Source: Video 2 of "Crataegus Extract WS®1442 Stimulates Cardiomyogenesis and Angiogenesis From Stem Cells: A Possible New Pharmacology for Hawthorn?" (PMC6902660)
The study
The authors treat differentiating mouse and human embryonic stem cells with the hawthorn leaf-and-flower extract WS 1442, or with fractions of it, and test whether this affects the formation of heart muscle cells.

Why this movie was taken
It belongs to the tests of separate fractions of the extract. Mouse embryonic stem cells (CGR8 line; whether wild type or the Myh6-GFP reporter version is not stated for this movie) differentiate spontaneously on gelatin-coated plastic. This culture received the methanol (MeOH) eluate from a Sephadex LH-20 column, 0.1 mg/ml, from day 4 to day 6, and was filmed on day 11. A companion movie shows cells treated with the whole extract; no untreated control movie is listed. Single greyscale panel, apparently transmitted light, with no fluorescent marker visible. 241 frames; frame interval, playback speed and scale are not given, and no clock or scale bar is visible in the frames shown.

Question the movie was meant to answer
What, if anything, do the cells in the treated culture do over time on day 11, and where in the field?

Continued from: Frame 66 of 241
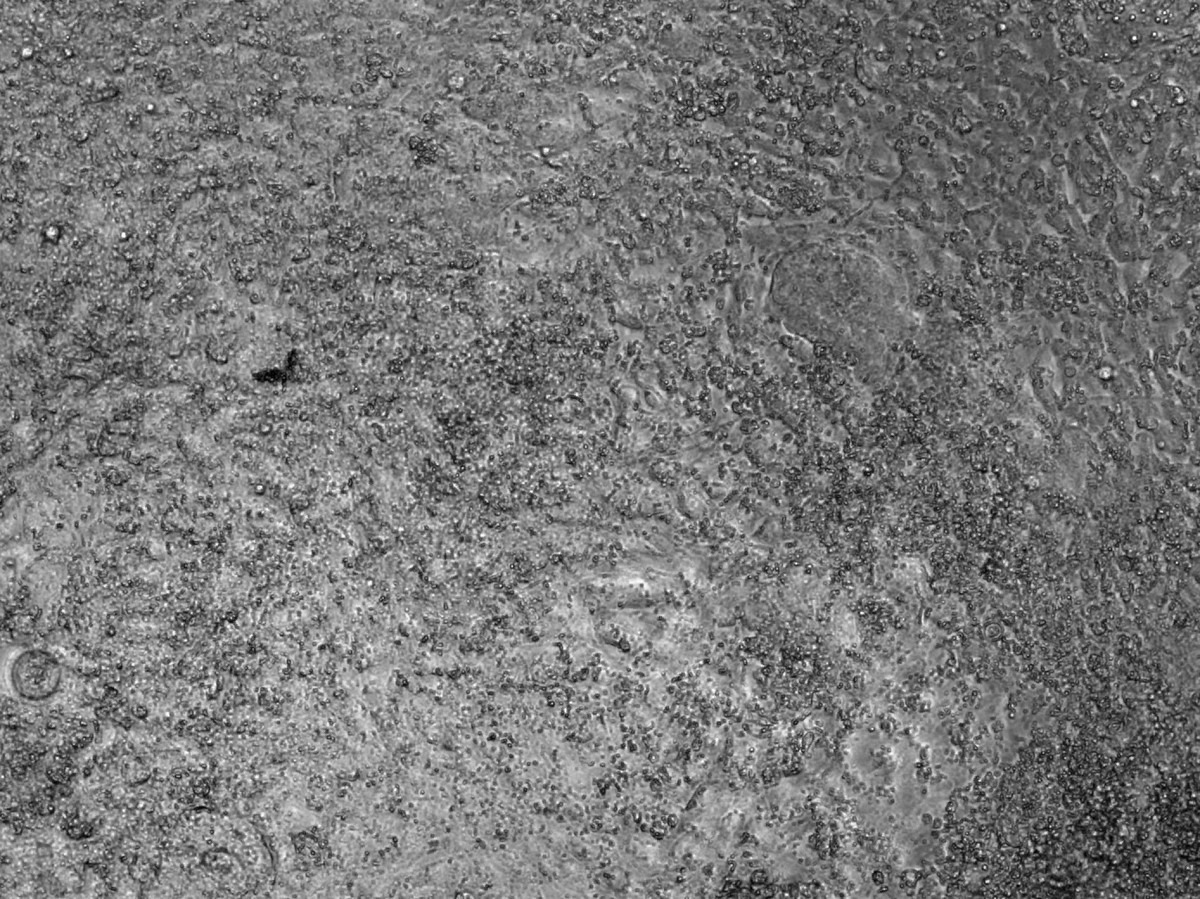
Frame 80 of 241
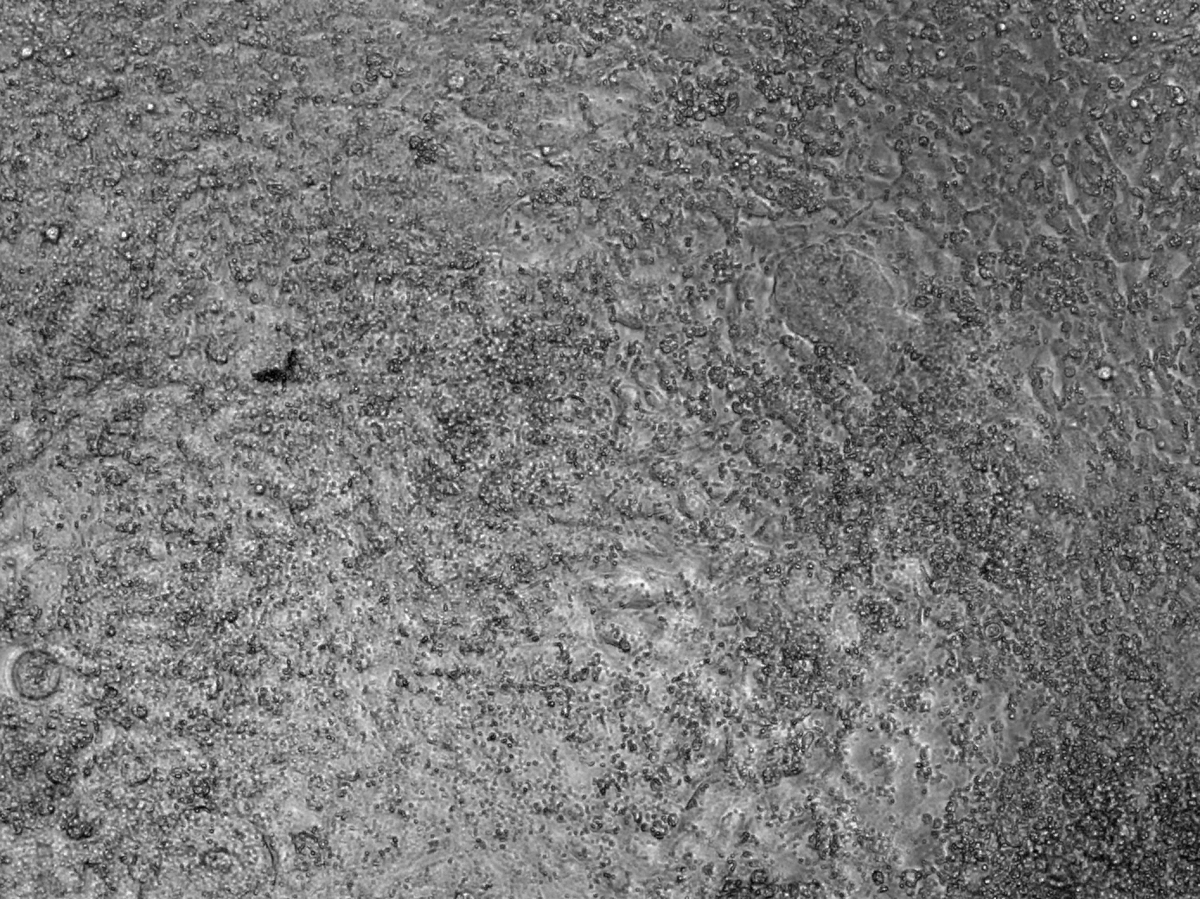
The rounded mound begins its fifth contraction near the end of this interval. At the start the patch beyond the dark clump is still completing its beat, strongest at frame 67. The layer then rests until the marginal spread cells twitch at about frame 75. The mound starts to shorten roughly four frames later and is strongest at frame 79; in the current frame its rims are still drawn together but easing. The central granular patch has not contracted yet.

The onset comes about eighteen frames after the mound's previous one. The delay from the marginal cells to the mound has lengthened from none resolvable in the last round to about four frames. A follower driven soon after its own beat responds late, because part of its inward current has not recovered; that would explain the long delay here after the prompt response that followed the skipped beat.

The ring-like structure stays put, and the displaced cells around the mound point inward toward it, so a passive shift of the whole sheet is unlikely. Cardiomyocyte identity is still inferred from behaviour.

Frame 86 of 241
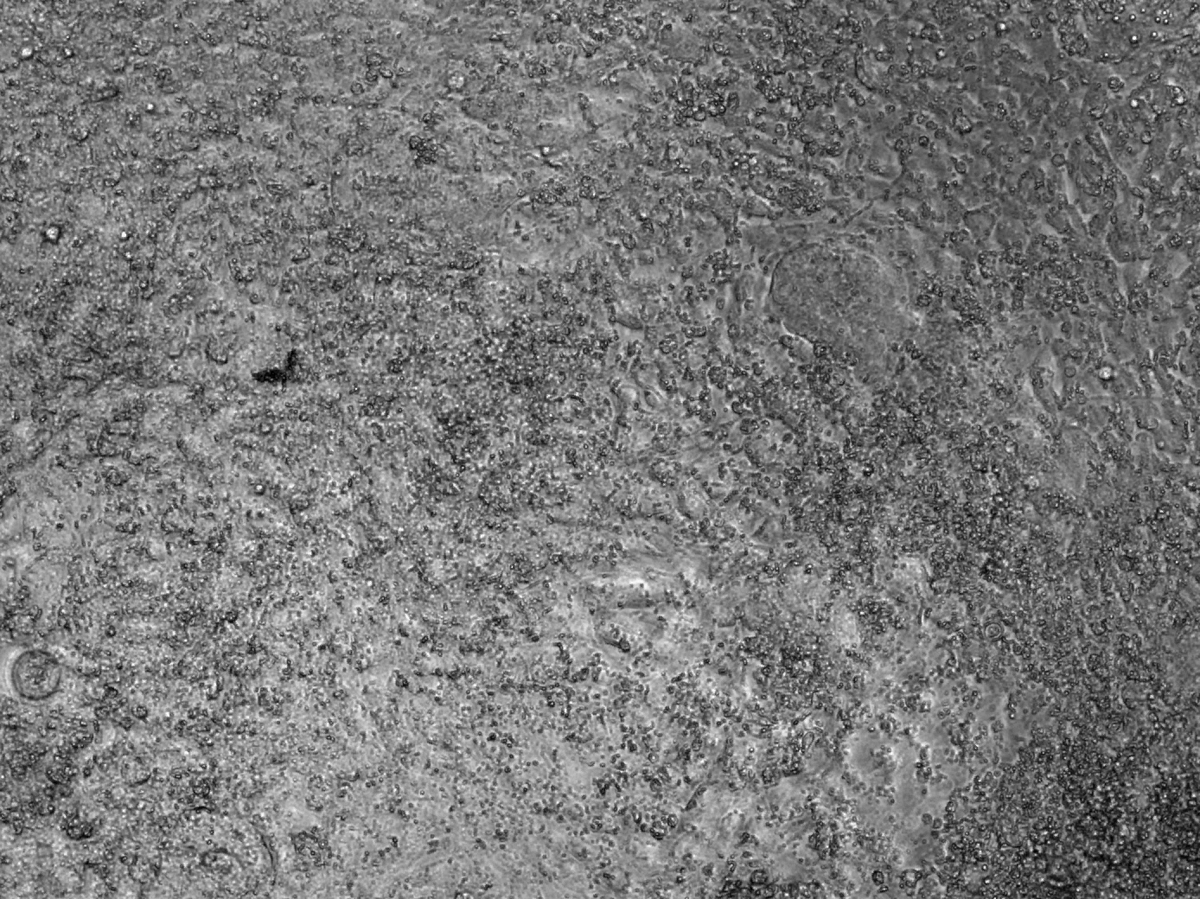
The mound relaxes while the central granular patch, the patch beyond the dark clump and the corner patch contract. The mound's rims are apart again by about frame 82. The central patch begins to shorten at frame 81, about three frames after the mound did, and is fully drawn in at frames 82–83. The patch beyond the dark clump shortens at frames 82–84 and the corner patch a frame later. By the current frame all are back at rest.

The lag from mound to central patch is again about three frames after a short gap, as it was before the pause, whereas it was two after the long one. That supports rest-dependent conduction between the two.

The dark clusters on opposite sides of the central patch move toward each other and back, so this is true shortening and recoil. The looped cells beside it are pulled along a little and probably do not drive the movement. The other two patches could be coupled to it, but the one beyond the dark clump has already beaten alone, so near-coincidence here may be chance.

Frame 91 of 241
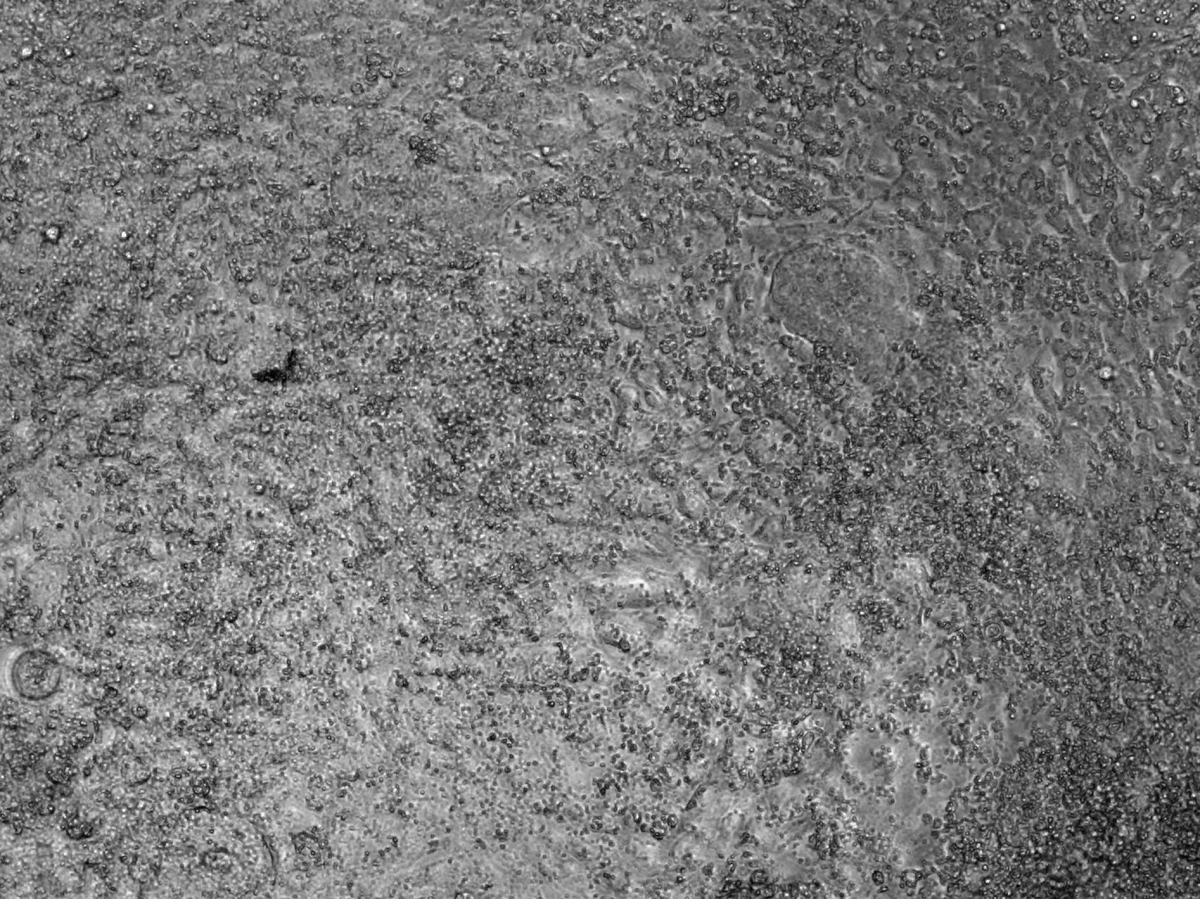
The mound and the central granular patch rest, but two groups at the field margin contract. The spread cells beyond the mound twitch around frames 89–91, and the dense dark cells farther along the same margin shorten together at frames 89–91, their neighbours pulled toward the edge. In the current frame the dark-cell group is still drawn in and the contraction is reaching cells on its inner side.

The mound does not answer the marginal spread cells this time, for the second occasion in the movie. As at the first failure, the marginal beat came only about eleven frames after the mound's last onset, earlier than the beats it followed. Refractory cells in the mound, or in the bridge leading to it, would block an impulse that arrives too soon.

The dark-cell group beat here without the mound, so it probably has its own pacemaker or a source outside the field. Between these beats the layer around the mound holds its shape, with calcium presumably low and crossbridges mostly detached.

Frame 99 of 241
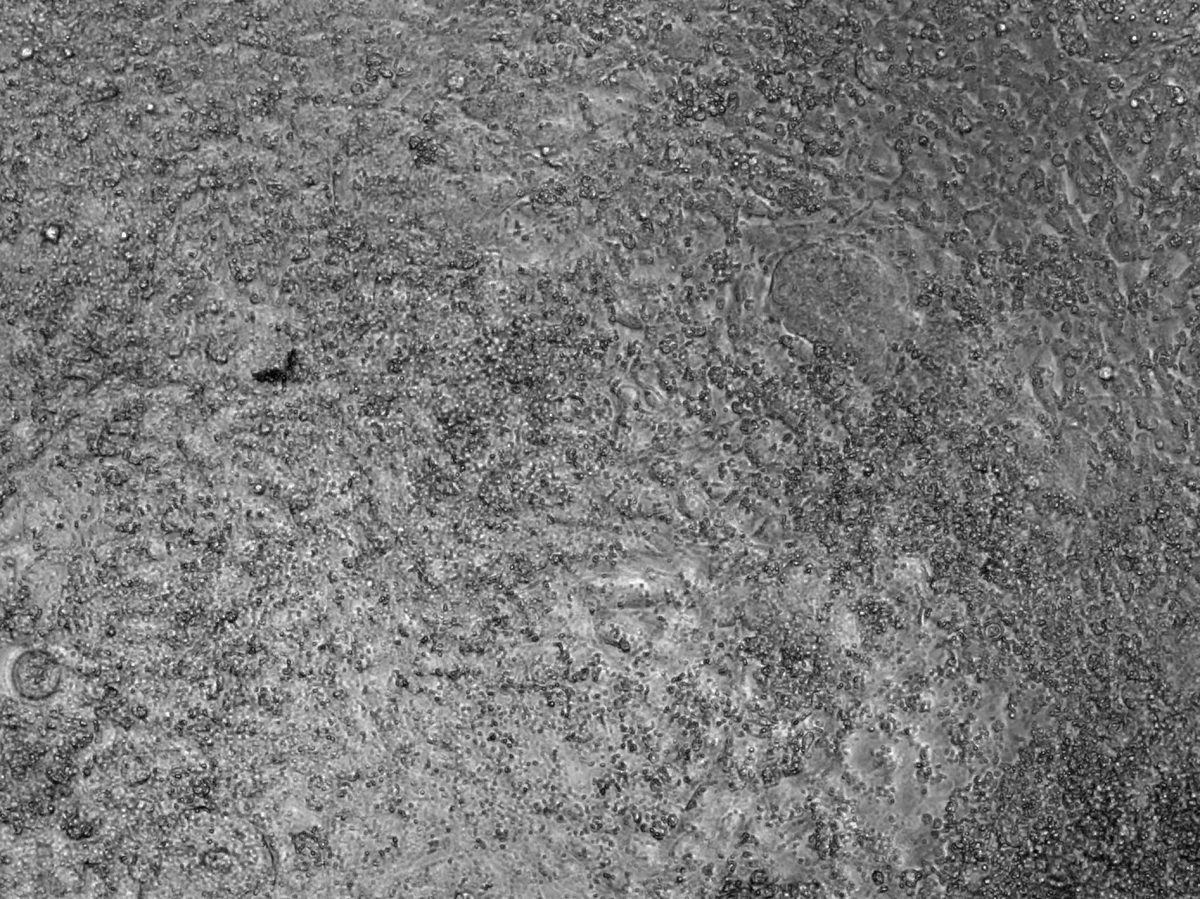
The patch beyond the compact dark clump contracts at frames 97–99, while the mound and the central granular patch stay at rest. Its granular cells are pulled together along the field margin and are already easing in the current frame; cells beside it, on the side toward the central patch, are now shortening in turn. The dense dark cells at the opposite margin relax at the start of the interval.

This patch has now beaten at about frames 7, 22, 37, 53, 67, 83 and 98, a gap of fourteen to sixteen frames. It keeps this pace whether or not the mound and central patch fire, which points to its own pacemaker. A steady rhythm fits a group whose membrane drifts to threshold at a stable rate, while the mound's uneven gaps fit a group that sometimes fails to be excited.

The mound has rested about twenty frames since its last onset, longer than its usual short gap, because the marginal beat near frame 90 failed to reach it. The ring-like structure stays still, so the moving patch is a local contraction.

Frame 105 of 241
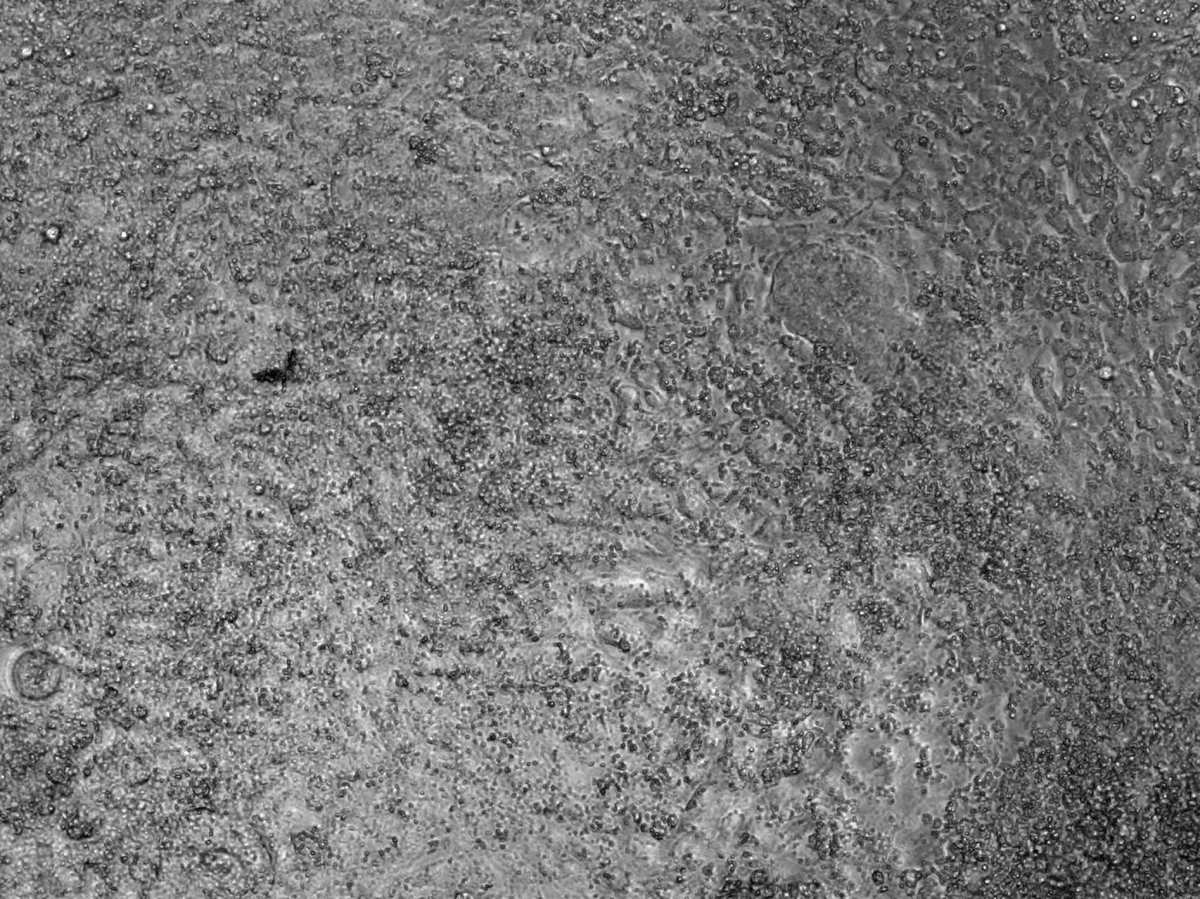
The corner patch near the ring-like structure contracts at frames 103–105, with its curved cell outlines pulled toward a common centre, and is relaxing in the current frame. The cells beside the patch beyond the dark clump finish their own beat at the start of the interval. The central granular patch and the dense dark cells rest.

The spread cells at the margin beyond the mound shorten again at frames 104–105, about fifteen frames after their last beat. In the current frame the mound looks slightly softer and its far rim may have moved a little. That is too small to separate the start of its own contraction from a passive tug by the marginal cells.

The mound has rested about twenty-seven frames, so if these cells drive it, its channels should be well recovered and able to respond quickly.

The corner patch beats at a time when neither the mound nor the central patch does. Its gaps so far vary from about thirteen to twenty-six frames, so its pacemaker is irregular or its excitation sometimes fails.

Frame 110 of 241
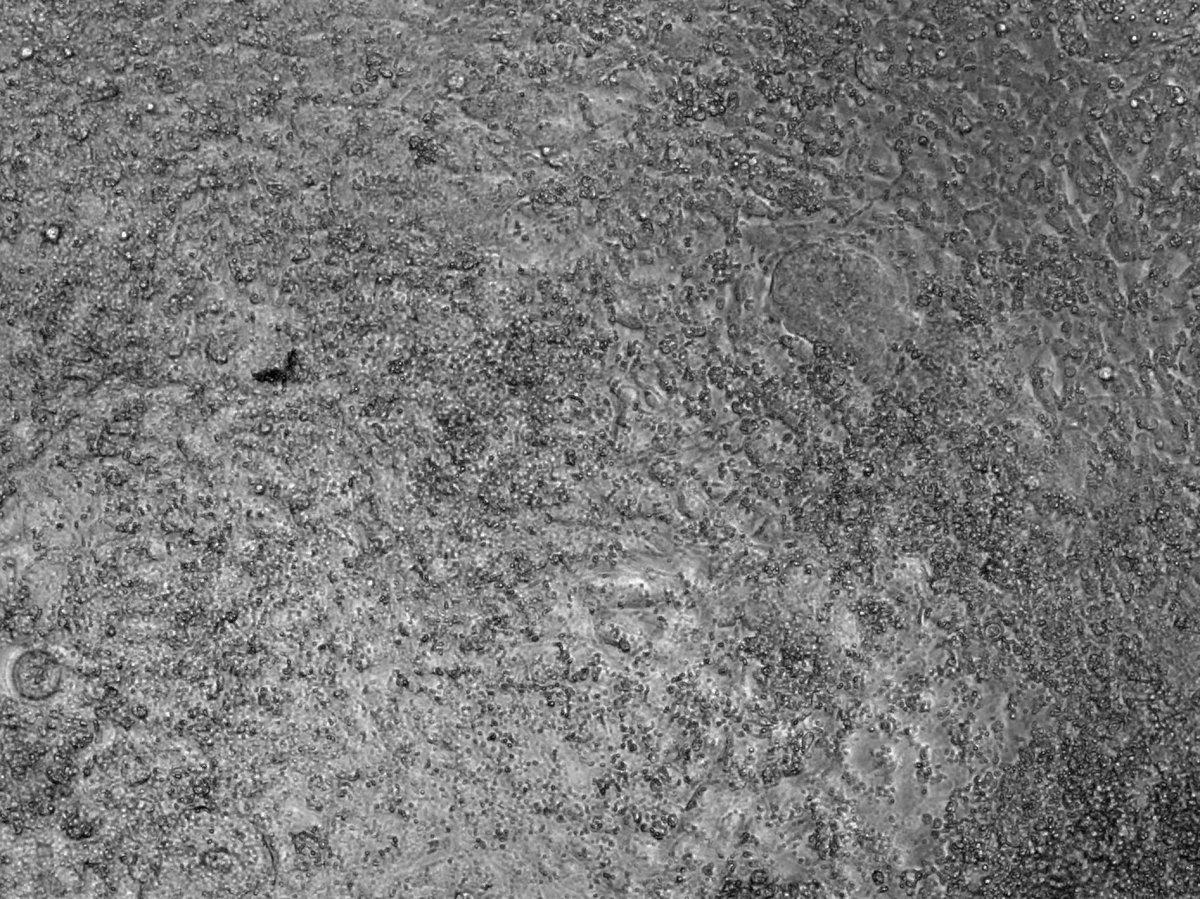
The mound completes its sixth contraction and the central granular patch follows. The mound is drawn in at frames 106–107, about one frame after the marginal spread cells, and has largely relaxed by frame 108. The central patch contracts from frame 108, is strongest at frame 109 and is letting go in the current frame, although its clusters are still pulled inward. The dense dark cells at the margin shorten at frames 108–110.

Both delays are short here, about one frame into the mound and two from mound to central patch, after a pause of about twenty-seven frames. The same was true after the mound's earlier long pause. Repeated quick conduction after rest, and slow conduction after short gaps, fits tissue in which sodium or calcium channels have not fully recovered when an early impulse arrives.

When the central patch shortens, its opposite sides approach by about 3% of the distance between them, and the looped cells are tugged along slightly. This is local shortening, as the ring-like structure does not move.

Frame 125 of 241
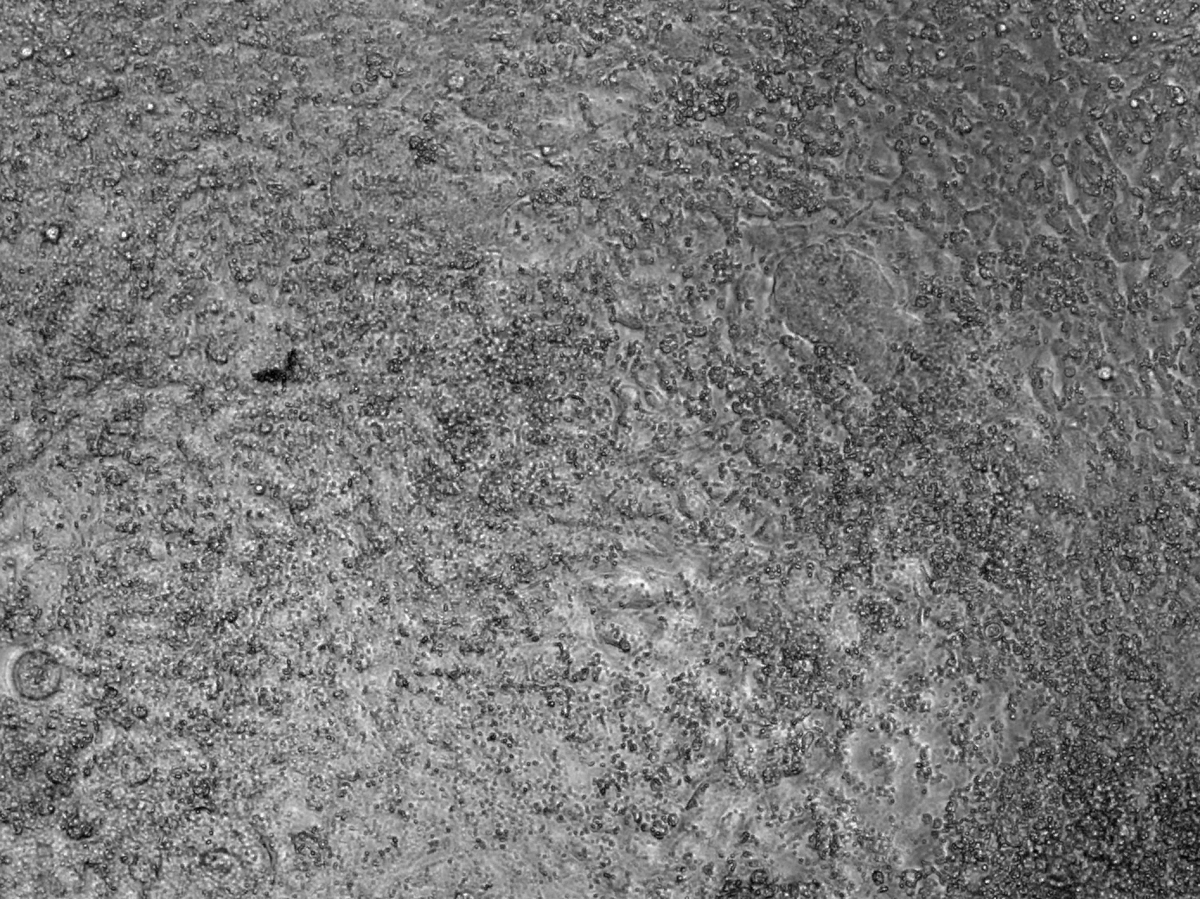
The mound makes its seventh contraction at the end of this interval. First the central granular patch finishes relaxing, by frame 112, and the patch beyond the dark clump beats at frames 111–112, with its neighbouring cells following at 112–114. The layer then rests. The marginal spread cells twitch around frames 120–121, and the mound shortens about three frames later, strongest at frame 124. In the current frame the mound has begun to ease, the corner patch is just starting to contract and the central patch is still at rest.

The mound's onset comes about seventeen frames after its last one, its usual short gap, and the delay from the marginal cells has lengthened from about one frame to three. A response that slows as the rest before it shortens is typical of incomplete recovery from refractoriness.

Each mound beat is similar in size, so shortening itself is not failing; only the timing of excitation varies. Pacemaker currents probably set the rhythm elsewhere and the mound follows when it can, although an independent mound pacemaker pushed by its neighbours is also possible.

